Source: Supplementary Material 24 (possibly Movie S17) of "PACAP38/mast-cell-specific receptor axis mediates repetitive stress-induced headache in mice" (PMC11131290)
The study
The authors use repeated restraint stress, or injection of the neuropeptide PACAP38 into the dura mater, as headache models in wild-type male mice and mice lacking the mast-cell receptor MrgprB2, and record trigeminal ganglion (TG) neuron activity.

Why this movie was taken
It appears to be one of a set of recordings of the intact, surgically exposed TG in a live, anaesthetised mouse. Primary sensory neurons express GCaMP3 from the Pirt promoter (green, brighter when calcium rises). Single panel, 5x objective. Depending on the movie, the TG is filmed without stimulus, or with a 0.4 g von Frey filament or capsaicin applied to the V1 (ophthalmic) facial skin, after four baseline cycles. File order hints at capsaicin in a PACAP38-injected wild-type mouse, but genotype, treatment and stimulus are unconfirmed. No labels, clock or scale bar seen in the first and last frames; frame interval of this file is not stated.

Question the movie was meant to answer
Do individual TG neurons change their calcium signal during the recording, and if so which, when and where?

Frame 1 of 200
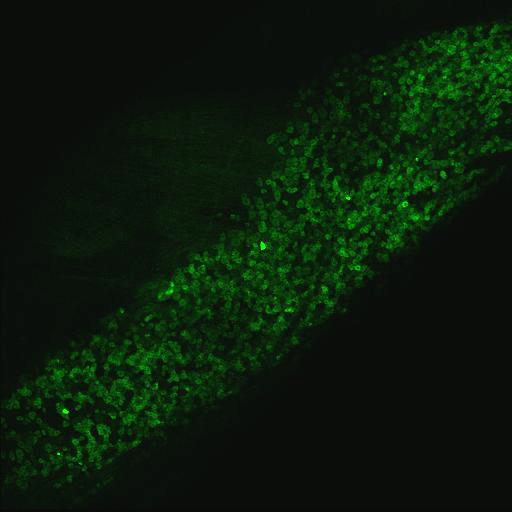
The trigeminal ganglion houses the cell bodies of the sensory neurons that serve the face and dura, here exposed in what is probably a live, anaesthetised mouse. Many hundreds of somata, perhaps about a thousand, pack into a broad oblique band, and the faint, striated tissue along one side is probably axon bundles entering or leaving the ganglion. Each neuron is pseudounipolar: one axon branch reaches skin or meninges and the other reaches the brainstem. Spikes arriving from the periphery also invade the soma, where they open voltage-gated calcium channels, so GCaMP3 brightens and reports which neurons fired. Neighbouring somata lack synapses on one another, although satellite glia, unlabelled here, can couple them in other studies of injured or inflamed ganglia.

Most neurons now appear to be at rest, with dim, fairly even GCaMP3. Many look like rings because the sensor is largely kept out of the nucleus. A handful of scattered cells shine far brighter, one of them mid-ganglion beside the fibre-rich side and already at the top of the recorded range. These could be firing spontaneously, sensitised, or damaged and calcium-loaded; high sensor expression is also possible, and one frame cannot separate these. The test is whether cells rise and fall, and whether any responders cluster in one territory, as input from V1 skin would predict.

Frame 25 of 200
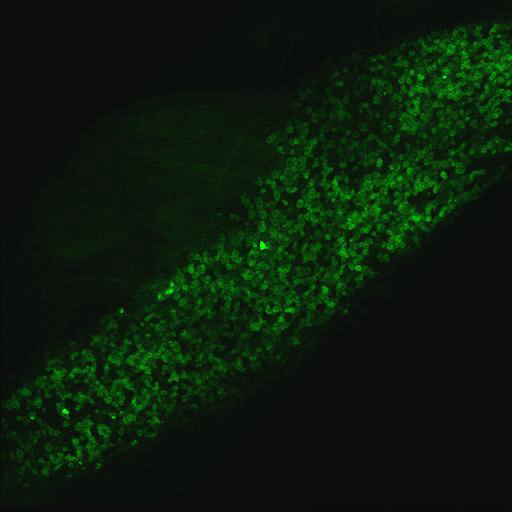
Scattered neurons are already firing asynchronously while most of the ganglion stays quiet: about 35 somata rise sharply at least once in these 25 frames, in both halves. Near the narrow end, one soma is bright at frame 1, dim soon after, bright again at 20 to 23 and dim by 25. Its neighbour brightens at 9, holds to about 20 and then fades. In the wider half, a mid-region soma bright at first dims after frame 6 and brightens again at 11 to 13, while a cell at the far wide end lights from 6 to 16. Because adjacent cells hold steady, these are probably calcium transients from separate spike bursts: entry through voltage-gated channels, then slower clearance by pumps and mitochondria.

The responders do not fill one territory, which fits spontaneous activity better than a shared V1 input or glial coupling. Whether this firing is ordinary or sensitised cannot be judged without a control. The brightest mid-ganglion cell appears constant, but it sits at the recording's ceiling, so bursting there would be hidden; sustained calcium load, damage or high sensor expression remain possible. A soma touching it is lit over most of frames 2 to 14 and then dims, so that spot holds at least one active neuron.

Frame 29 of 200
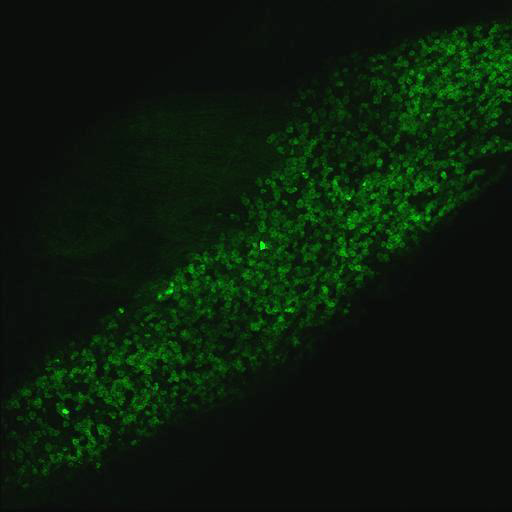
Several neurons are firing one after another, and most of them have fired before. In the wider half, the mid-region soma that was lit at the start and again near frame 12 lights at 26, dims at 27 and recovers at 28 and 29. As it dims, a small pair above the gap brightens for one sample. At 28, two close neighbours on the fibre-rich side brighten together; one fades at 29 while another soma brightens in the middle of this half. The narrower half takes part too: the narrow-end soma flashes at 28 and another near its fibre side begins to rise.

Each cell follows its own time course while its neighbours barely change, so these are probably short spike bursts rather than a wave of calcium passing through coupled glia. The neighbours that brightened together could share input or coupling, but one coincidence cannot show it.

About 10 of 13 newly rising somata lie in the wider half, close to that half's share so far, so there is no new regional response. Activity remains sparse and staggered, without a common stimulus response.

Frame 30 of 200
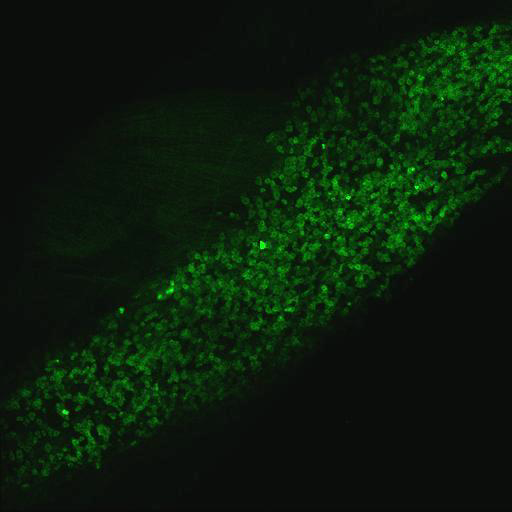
More neurons in the wider half are now active. Between the mid-ganglion bright cell and the outer margin, at least four somata brighten within one sample: one near the fibre-rich edge, two close together above and beside the gap, and a dimmer one nearer the bright cell. The two beside the gap were also lit over the same opening frames, so they may share an input, though they have not always fired together. The mid-region soma stays bright, while the fibre-side cell still bright at frame 29 has faded back. Spike bursts probably load each soma with calcium quickly, and how long it stays bright then depends on firing and clearance.

The tissue shifts in this same sample, more than at any earlier time, and whole patches of resting neurons brighten in both halves. In the narrower half a soma at the fibre-rich edge also gains signal. Focus therefore probably exaggerates this step, most of all for the dimmer new cell, and it does not establish a regional bias. Most neurons between the responders stay dim, which argues against spread through coupled neighbours. One sample cannot show whether a stimulus has begun.

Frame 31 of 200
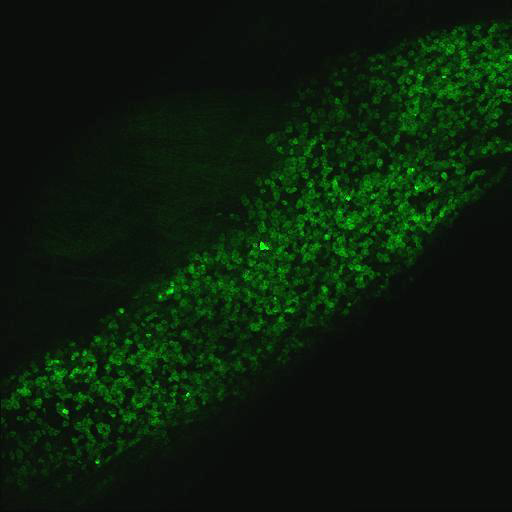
Activity now appears in both halves of the ganglion, with more somata rising sharply in this sample than in any before, about thirteen. In the narrower half, a soma near the outer margin and another right at that margin, closer to the ganglion's end, stand out brightly where neither did one sample before, and the soma touching the mid-ganglion bright cell lights again. Bursts that load these cells with calcium are a likely cause. However, the tissue makes its largest shift so far in the same sample and resting neurons around them come into sharper view, so a change of focal plane could have exposed cells that were already bright. They need to fade while their neighbours stay visible before they count as transients.

In the wider half, the fibre-edge neuron is falling back toward baseline, while the pair by the gap and the mid-region soma stay bright. The dimmer cell nearer mid-ganglion also stays raised, within a patch that brightened as a whole, so focus may explain that one. Most neurons remain near rest, and a shared input cannot be inferred from onsets that coincide with tissue movement.

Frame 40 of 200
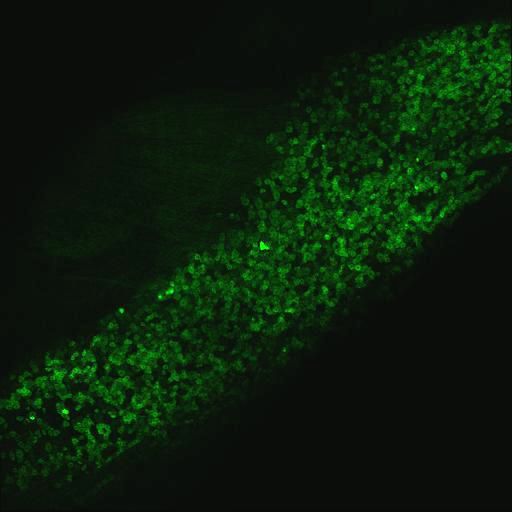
The two neurons that appeared in the narrower half at frame 31 probably did fire brief bursts: both are back near baseline by frame 33 while resting cells around them stay visible, the test I set earlier.

Activity then moves on without spreading. Another soma farther inside that half flashes at frame 33 and dims by 34, whereas a small cell nearer the fibre-rich edge stays lit to about frame 37 and is gone by 39. By frame 40 the narrow-end neighbour that was lit at 9 to 20 fires again, and a fainter cell lights near the outer margin. In the wider half, the mid-region soma has faded, and of the two cells by the gap one has faded while the other is still lit. Short and long signals probably reflect single bursts versus repeated firing, with calcium extrusion ending each.

The soma touching the mid-ganglion bright cell stays lit through 40, and two fibre-side cells in the narrower half, bright from early on, have brightened further since about 20. Bright cells are therefore not fixed, although part of that rise coincides with the tissue shift at 30 to 31. Most neurons stay at rest, so nothing yet resembles a shared stimulus response.

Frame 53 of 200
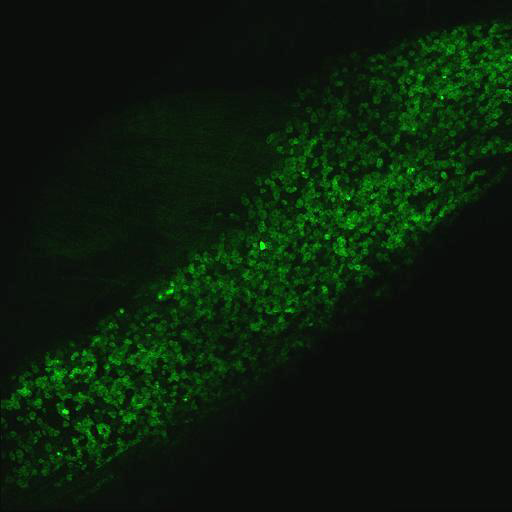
Neurons keep firing on their own schedules, and most of those now lighting have fired before. The narrow-end soma that lights at 53 is the one lit at frame 1 and at 20 to 23, and the mid-region soma of the wider half, raised from 44 to about 54, was lit at the start, near 12 and at 28 to 37. Renewed bursts after calcium clearance would explain this, and fit ongoing intermittent discharge.

Durations vary widely. The cell I called faint near the outer margin at frame 40 brightens by 42, stays lit through 44 and is dark by 47, while the one near the narrow end persists to about 49 and fades by 53. The soma touching the mid-ganglion bright cell, lit since 31, falls back between 42 and 44. Long signals probably mean repeated spiking that outpaces calcium clearance; short ones, single bursts.

From 49 a fibre-side soma lights, and by 51 to 53 a few cells light in turn toward the far wide end. Their neighbours stay dim, so this is turnover within a recurring set of active neurons more than recruitment. A small shared input to the wide end remains possible, but no field-wide response appears.

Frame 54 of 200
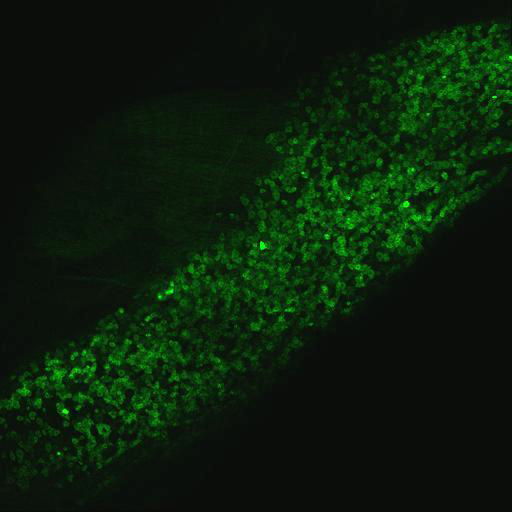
One neuron in the wider half, toward the outer margin, has gone from indistinguishable to one of the brightest cells in the ganglion within a single sample, probably because a burst of spikes opened its voltage-gated calcium channels. A second, smaller soma lights at the far wide end, while one of the cells lit there at frame 53 has dropped back to near baseline. A small bright cell near the outer margin of the narrower half has also faded, but the one near the narrow end stays lit.

Resting neurons along the outer margin come into sharper view at the same time, so a focal shift may exaggerate the new signals. The brighter soma still far outshines its newly sharpened neighbours, which favours a real calcium rise, though its later decay must confirm this. With cells switching on and off in the same sample and most staying at rest, this remains turnover among sparse, independently active neurons, without a common response.

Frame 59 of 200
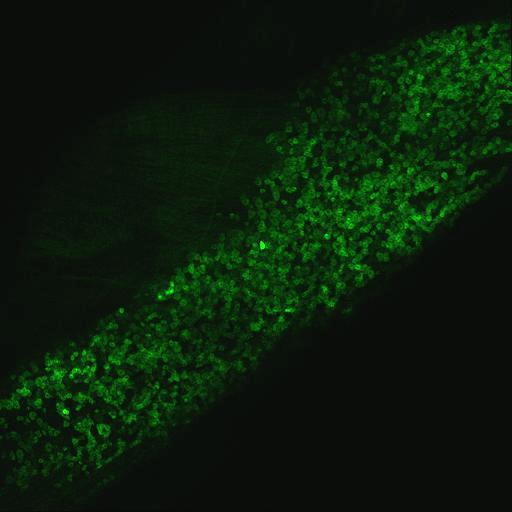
The ganglion has quietened, with fewer neurons carrying raised calcium than at frame 54. The soma that lit abruptly toward the outer margin of the wider half is back near baseline one sample later while resting neighbours stay visible. That supports a brief spike burst cleared by calcium pumps and buffers, though a one-sample signal cannot rule out motion. The cells at the far wide end and the small one near the narrow end also fade over the next few samples.

A few weak signals replace them. A small cell toward the outer margin of the narrower half flashes at 56 and is gone by 58, a fibre-side soma is clearest at 57 to 58 and lost by 59, and one in the wider half shows from 56 and remains faintly lit. Neurons along part of the outer margin dim together, more likely from focal drift than shared calcium loss.

The mid-ganglion bright cell barely changes. This lull fits intermittent, independent firing; nothing yet suggests a stimulus response.

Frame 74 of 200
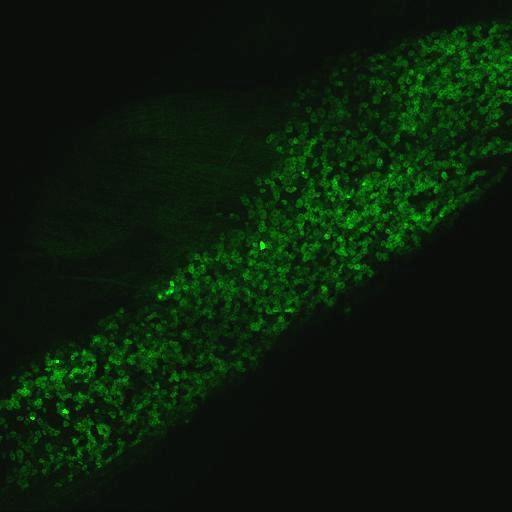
Neurons come out of the lull but still fire sparsely and in turn, and nearly every soma that lights has been active before. A soma beside the gap in the wider half, lit at the start and again from 30, is lit from 63 to 70 and gone by 71, as expected if repeated spikes kept calcium entry ahead of clearance. The soma touching the mid-ganglion bright cell fires again at 61 and 64 to 68. By contrast, a small fibre-side cell and one toward the outer margin of the narrower half stand out only near 61, probably brief bursts. One of the bright adjoining fibre-side cells in the narrower half climbs steadily from about 60, a slow gain unlike these bursts.

At 71 a fibre-side soma and another deeper in the wider half light up; by 74 both have dimmed, while a different cell close to the first and two in the middle of that half are now lit. Near the narrow end, one soma is bright at 71 and 74, and the one lit at 40 lights again from 72. Both halves take part while most neurons stay at rest, so independent intermittent firing fits better than a shared V1 input. Nearby cells taking turns could share input, but nothing here shows coupling.

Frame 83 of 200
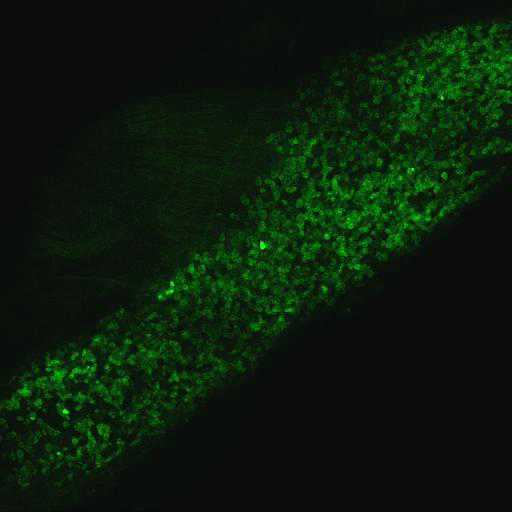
Individual neurons keep firing in separate episodes. The fibre-side soma lit at frame 74, already active at 28 and from 49 to 58, is dim at 75 and 77, bright again at 79 to 82 and gone by 83, while its neighbours barely change. That probably reflects fresh spike bursts after calcium from earlier ones was cleared. Most other cells rising here have also fired before, including the soma touching the mid-ganglion bright cell, which flares at 79, so ongoing intermittent discharge fits better than a single stimulus-locked response.

Elsewhere, one of the two mid-region somata in the wider half stays raised to about 77, and a cell at the far wide end lights at 75 and fades after 80. By 83, another soma there is lit, along with one above the gap that brightened at 81. Near the narrow end, one of the cells active at 74 has faded by 80; the other stays bright to about 79 and is weaker but still raised at 83. A different small one, active since the first frame on and off, is lit from 81, whereas a soma toward that half's outer margin shows only at 79.

Gains and losses roughly balance across both halves, so activity is redistributed without broad recruitment. A common V1 response is still not evident.

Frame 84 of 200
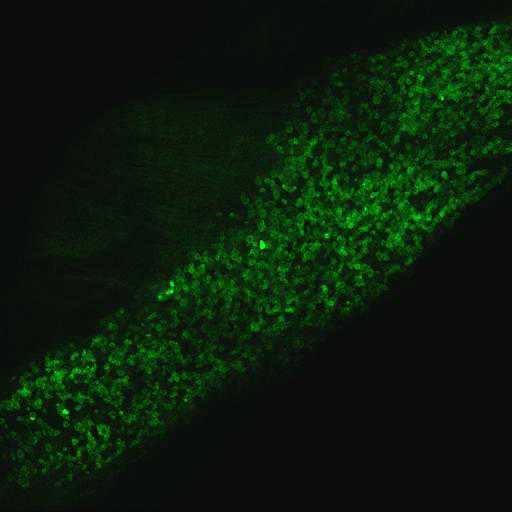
A few active neurons are clearing calcium in this one-sample step, and no new firing is convincing. The soma above the gap in the wider half, lit since about frame 81, drops back almost to its neighbours' level, and the small cell near the narrow end fades as well. Their bursts have probably ended, leaving pumps and buffers to bring calcium down. The lit cell at the far wide end is weaker but still distinguishable, so its calcium may be falling more slowly or it may still be firing.

The largest change, along the outer margin of the wider half, is probably not neuronal: many resting somata come into view together with their ring shape intact and none stands out, as a small tissue or focus shift would produce. That same shift could have contributed to the apparent fades, though neurons next to the cell above the gap remain visible. The mid-ganglion bright cell holds steady, and nothing suggests a shared response.

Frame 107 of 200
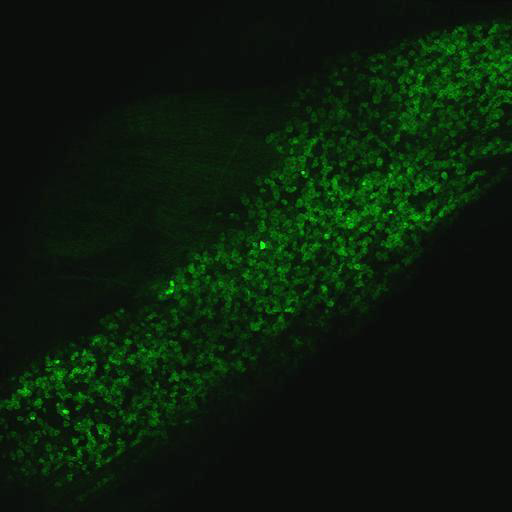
Individual neurons keep taking turns firing, and about 30 of 36 somata that rise in this stretch have risen before. The soma touching the mid-ganglion bright cell lights at 90 to 93 and is gone by 95, as it did at 31 to 42, 64 to 68 and 79. Near the narrow end, a small soma lit at 84 fades, flickers near 89 and is bright again from 104 to 107; it too was active at 9 to 20, 40 to 52 and 72 to 79. Renewed spike bursts after calcium clearance would explain both, and repeats at irregular gaps favour intermittent ongoing discharge over one stimulus-locked event.

At the far wide end, the cell lit at 84 is gone by 88, and a different one is raised on and off from about 93 to 103, then fades. A pair above the gap shows only at 95, a few small cells in the narrower half only around 99, and one on its fibre side at 103. By 107 two small somata are lit in the wider half, well apart; one is the fibre-side soma that fired at 74 and 79 to 82.

Neurons along that half's outer margin fade as a group, more likely from tissue or focus shift than calcium loss. No common V1 response is evident.

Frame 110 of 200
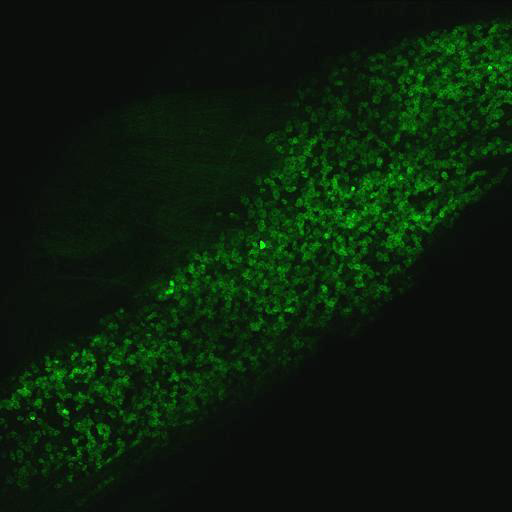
Neurons in the wider half are trading brief bursts. The two small somata lit there at frame 107 have both dropped back to their neighbours' level by 108, so calcium entry probably stopped early and clearance followed within one sample. A small cell at the far wide end shows only at 108 and another nearer mid-ganglion only at 109. In the middle of this half, one soma brightens at 109 and fades at 110, just as a close neighbour lights along with a different cell at the far wide end. The soma near the narrow end that refired at 107 stays raised, suggesting continued spiking.

Most of these active cells look small. Small trigeminal neurons are often nociceptors in other studies, and those expressing TRPV1 respond to capsaicin, but size alone cannot identify them here. With only one or two fresh cells per sample, a shared drive is not evident. The outer-margin neurons sharpening together at 109 to 110 probably reflect focus.

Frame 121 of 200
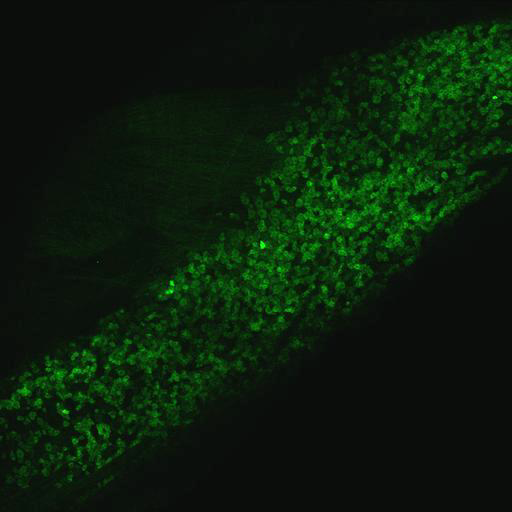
Neurons keep trading bursts, several of them deep in the wider half, without becoming synchronous. The mid-region soma lit at frame 110 loses about half its excess signal by 111 but stays raised to about 117, as if a strong burst were followed by weaker firing or slow clearance. The narrow-end cell that refired at 107 has largely faded by 112, and the far-wide-end cell is still raised then.

From 113 several small neurons deep in the wider half brighten. Two close together are lit to 115 or 116 and weaken by 117, while one nearer the far end is evident at 114 and again at 117 to 119. At 117 a soma above the gap lights briefly, and a far-end cell that has fired many times before becomes bright from about 116 and remains so at 121.

About 13 of 29 sharp onsets lie in this deep, far region. That is not clearly more than the region usually contributes, so a regional drive from shared input or local sensitisation is not shown. Most neighbours stay at rest, and a broad V1 response or spread through coupled cells remains unsupported. The mid-ganglion bright cell is unchanged.

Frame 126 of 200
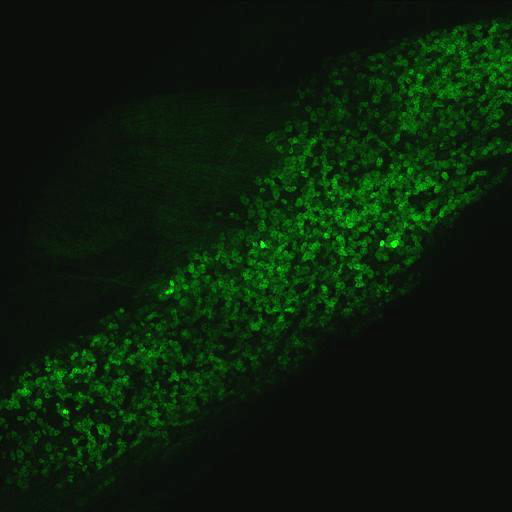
Two or three adjacent neurons near the outer margin of the wider half have just become bright together, the most striking local change in recent samples. They are indistinguishable from resting neighbours at frame 124. At 125 a compact bright patch, either one large soma or two touching ones, appears with a smaller cell close by, and all stay bright at 126. The patch shines solid, without the resting ring, consistent with a strong calcium load from sustained spiking.

The tissue shifts at exactly this moment, and the effect is strongest around this group: some resting cells beside it more than double in signal between 124 and 126. The patch far outshines them, but a bright cell lying just out of focus could also have come into view, so the shared onset is not secure evidence of joint firing. If it is real, axons serving the same peripheral site or coupling through satellite glia could explain it. In injured mouse dorsal root ganglia, sudden vessel movements have preceded bursts in neighbouring neurons [PMC12140901], so tissue movement might even provoke firing.

Elsewhere, the far-end cell lit at 121 fades by 123, a neuron near the gap that flashed at 54 shows again only at 122, and the repeatedly active fibre-side cell lights at 125. Activation remains local, without a ganglion-wide response.

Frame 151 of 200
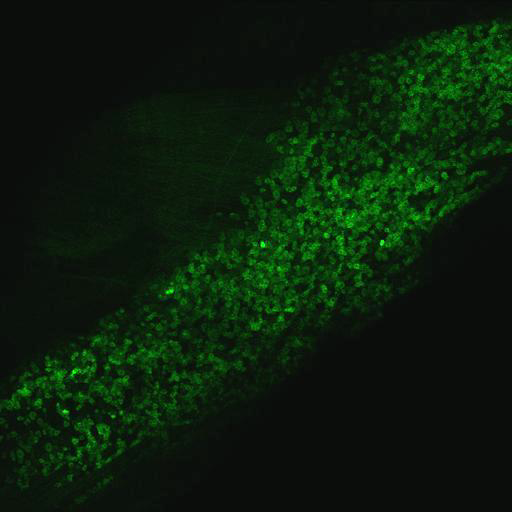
The neurons near the outer margin that brightened together have now parted ways. The compact patch is weaker by frame 130 and back near its neighbours by 134, while the smaller adjacent cell is still bright, and level, at 151. The patch's spiking probably stopped and its calcium was cleared; since cells beside it stay visible, focus alone is unlikely to explain that fade. The smaller cell shows no decline at all, so it may keep firing, clear calcium poorly, or be a constantly bright cell that the tissue shift at 125 brought into focus. The different courses argue against tight coupling through satellite glia.

A slower change occurs on the fibre side of the narrower half: one of the bright adjoining cells falls by about half between 125 and 145, ending a long plateau, while its neighbour keeps its signal. Fixed sensor expression would not explain that. The mid-ganglion bright cell also begins to weaken slightly, and the soma touching it flares at 127 to 129.

Elsewhere, neurons still take turns. One soma above the gap lights by 134 and is evident again at 151. At the far wide end, one cell is raised from 130 to 139 and another from 139 to 143. In the narrower half, one soma shows at 134 and small ones at 139 and 143. No common V1 response is evident.

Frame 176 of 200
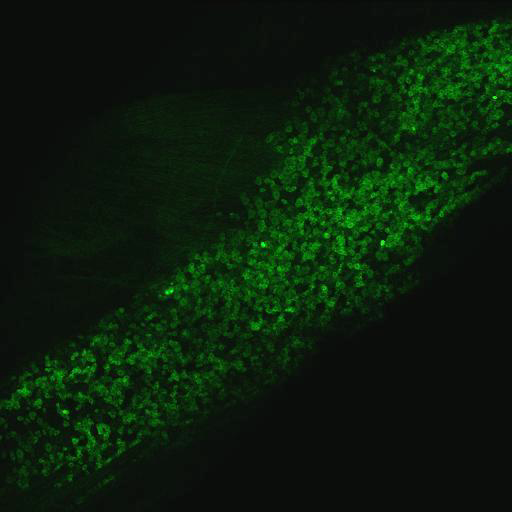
Neurons continue to fire in repeated episodes, while most of the ganglion stays at rest. A small soma at the far wide end is lit on and off until 158, is back near its neighbours from 159 to 168, then is bright again from 171 to 176. The neighbour touching the mid-ganglion bright cell flashes at 156 and flares at 161 to 163, after many earlier episodes, and a small cell near the narrow end shows at 155, 162 and 167 to 168. Calcium clearance between bursts would let the same cell reappear, and the irregular gaps favour intermittent discharge over one stimulus-locked event.

The mid-ganglion bright cell itself now loses signal and its bright core shrinks, so it is not a fixed feature; calcium may be falling, although a tissue shift near 164 could contribute. The small outer-margin cell that appeared near frame 125 is still bright and level at 176. That fits continued spiking, poor calcium clearance or damage, but also a constantly bright cell first brought into focus at 125.

The soma above the gap is evident at 163 and has faded by 176. Two adjacent far-end cells are lit at 168 and fade by 172, a hint of shared input, but no common V1 response appears.

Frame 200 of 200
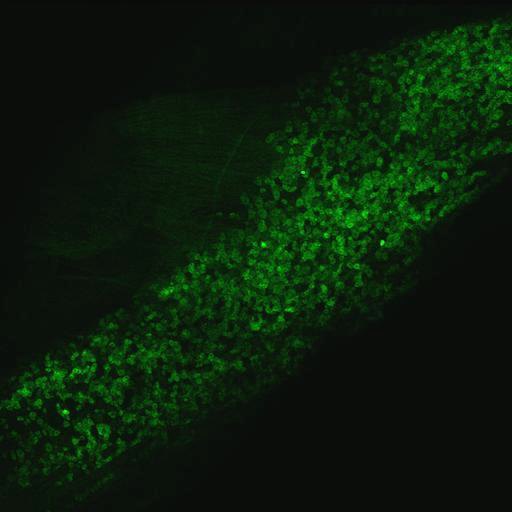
Sparse, staggered firing continues to the end of the recording, at a lower rate: about 1.4 sharp onsets per frame here, against about 3 in the first 60 frames. The repeat-firing cell at the far wide end loses its signal by frame 180. The mid-region soma that fired at 110 is lit again from 181 to 187, one toward the far end is lit at 188 and 192, and the narrow-end soma active since frame 1 fires again at 193 to 197. At 200 the fibre-side soma that has fired many times, from 28 on, is bright once more. Nearly all of these are returning cells, each probably showing a new spike burst followed by calcium clearance.

The remaining bright fibre-side neurons decline from about 188 to 200 while ring-shaped neighbours remain visible. Their spiking probably subsided; fixed high sensor expression would not explain this loss. The mid-ganglion bright cell is now smaller and clearly weaker than at the start, although the soma touching it still flares at 183 to 185. The small outer-margin cell seen since 125 has not changed.

Individual neurons clearly change in both halves, but no synchronous response or single responding territory appears. Without stimulus timing or a control, weak evoked firing and sensitisation cannot be excluded.

